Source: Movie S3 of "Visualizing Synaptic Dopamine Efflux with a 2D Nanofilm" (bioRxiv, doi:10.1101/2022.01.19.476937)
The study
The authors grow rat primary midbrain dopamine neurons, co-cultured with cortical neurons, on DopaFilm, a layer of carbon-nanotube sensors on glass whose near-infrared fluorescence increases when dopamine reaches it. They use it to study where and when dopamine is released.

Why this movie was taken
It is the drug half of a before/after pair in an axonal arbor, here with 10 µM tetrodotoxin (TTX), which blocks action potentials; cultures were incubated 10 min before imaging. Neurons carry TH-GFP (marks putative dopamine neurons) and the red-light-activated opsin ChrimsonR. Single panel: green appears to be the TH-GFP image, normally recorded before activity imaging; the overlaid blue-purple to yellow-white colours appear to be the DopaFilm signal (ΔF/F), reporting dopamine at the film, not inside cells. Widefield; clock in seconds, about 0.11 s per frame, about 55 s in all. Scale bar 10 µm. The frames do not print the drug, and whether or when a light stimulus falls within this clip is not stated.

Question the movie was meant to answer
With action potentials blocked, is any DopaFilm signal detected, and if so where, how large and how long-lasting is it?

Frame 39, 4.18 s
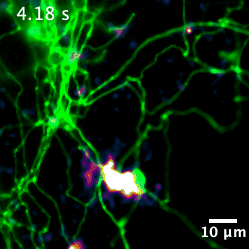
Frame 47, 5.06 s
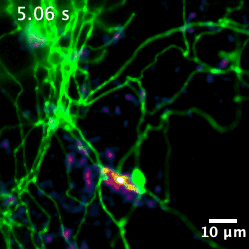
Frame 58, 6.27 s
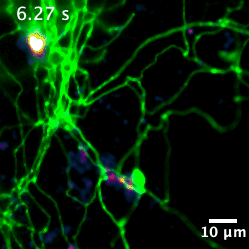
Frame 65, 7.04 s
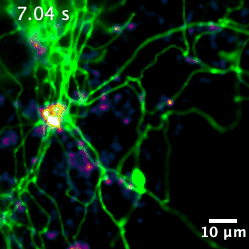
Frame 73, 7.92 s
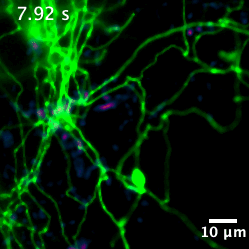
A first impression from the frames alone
One micro-site acts as the repeating core of bursts for about 44 s with spikes blocked. Seen: DopaFilm bursts begin here at about 4, 18.3, 26.5 and 47.5 s (the last two from earlier notes). In the close-ups, the last core at 5.06 s, the burst centre at 18.26 s, the fading core at 18.81 s and the weak remnant at 48.51 s fall within about 1 µm of each other by eye, much tighter than the patch itself (up to 15 µm). A second weaker bead, about 4 µm nearer the swelling, also reappears (4.62, 5.06, 6.27, 7.04 s). Known: only a subset of dopamine varicosities is release-competent. Inference: one stable nanodomain may start each burst and sometimes recruit neighbours, which would explain why the bursts differ in size but share a centre. A locally sensitive patch of film or a fixed contact point could also do this.

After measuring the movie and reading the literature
Same dopamine spot recurs despite blocked spikes
With nerve impulses blocked, all four bursts of dopamine signal on one nerve branch shared the same brightest spot over 44 seconds, but only two of the four visibly started there and one seems to have started at a second spot 4 µm away; the paper already plots the repeated bursts.

Two things go against the strong reading, and come first. Only two of the four bursts visibly begin at the proposed site. And the decisive tests, a uniform dopamine puff, unclipped data, calcium and marker staining, cannot be run on this movie.

With action potentials blocked, neurons can still release occasional packets of transmitter. The question is whether one small site keeps doing so on a short neurite. Four bursts appear there, at about 4.1, 18.3, 26.5 and 47.5 s. In 4 of 4, the burst's average map peaks at one spot within about 0.5 µm. In 36 of 49 unclipped frames the local peak lies within about 0.8 µm of it; the other 13 are mostly late, dim frames. The first reader's observation therefore holds.

Its interpretation holds in part. The spot is lit before the second bead, 4 µm away, in burst B (0.44 versus 0.00) and weakly in D (0.15 versus 0.04). In C the second bead leads (0.20 versus 0.05), and both are then near clipping together. In A both brighten between two frames and near clipping, so order is unknown. The ratio of second bead to core runs from 0.31 to 1.02. A fixed core plus a variably joining second site fits better than one master site.

Could the film create the core? It responds patchily to uniform dopamine (Fig S2A). Before TTX the same spot is a local peak in both field-wide responses, which counts against a purely biological reading. Yet its contrast over surroundings was then about 1.5, against 3.4 in TTX (medians), and fixed gain cannot change the ratio between beads. Dopamine in those responses was not uniform, so film sensitivity is weakened, not excluded. Nor is the spot a distinct GFP-bright varicosity.

The paper already holds the main point. The Fig 4A TTX projection is brightest here, and Fig 4C plots four events at matching times, away from the stimulus marks. Fig S5 shows a different spot where one of four sites remains repeatedly active in TTX. The eLife version (PMC9363124) gives event rates per site in TTX. Hippocampal release sites are also reused (PMC7060041).

What was seen is a shared core and two beads, in four bursts on one neurite. That this is release from a fixed place is inferred, at about 70%. One site starting every burst is about 10%. Recruitment and active-zone structure are untested. Only the joint behaviour of the beads is left as new, and it is weakly supported.

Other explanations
1) Sensitive film fixes the peak while release varies in position nearby: about 20% as main cause. For: patchy response to 10 µM dopamine (Fig S2A); the core is also a local peak in S2 and holds the peak in 57 of 123 frames, against about 4% of the search area. Against: S2 contrast (median 1.5) is too small to give the TTX contrast (median 3.4), and a fixed gain map cannot change beta/alpha. Not excluded, because dopamine in S2 is not uniform. 2) Closer neurite-film contact: overlaps with 1, not testable here. 3) Two independent sites with coincident events: cannot be told from coupled sites with four bursts. 4) Light-evoked release in TTX: under 5%; stimulus wedges at about 3, 14 and 21 s do not match the bursts (read by eye). 5) Noise or spliced frames: under 3%.

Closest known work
Nearest: PMC9363124 (opened; eLife version of the source). Same experiment; reports 0.29 ± 0.24 TTX events per s per release site, so repeated spike-independent events at fixed sites are known. Left over: burst-by-burst location and the varying second bead. PMC13632744 (opened at keyword passages): DopaFilm, single-bouton, TTX-resistant release, clustered active boutons; the passages seen do not treat repeated starts at one point. PMC7060041 (opened at keyword passages): reused vesicle release sites in hippocampal active zones, about 27 nm precision, action-potential evoked, not dopamine. PMC9937654 and PMC6754207 (not opened, search abstracts only): active zone-like dopamine release sites; RIM needed for stimulated but not spontaneous somatodendritic release.

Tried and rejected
One site starting every burst: only 2 of 4 visibly alpha-first, C against, A clipped. My earlier statement that A, B and D begin at the core rested on clipped centroids and is withdrawn for A. Film gain as sole cause: weakened by the linear contrast test, not excluded. Earlier contrast values used a nonlinear colour index and are replaced. Light-evoked bursts: times do not match. Movies S1 and S5 as same-spot controls: different fields.

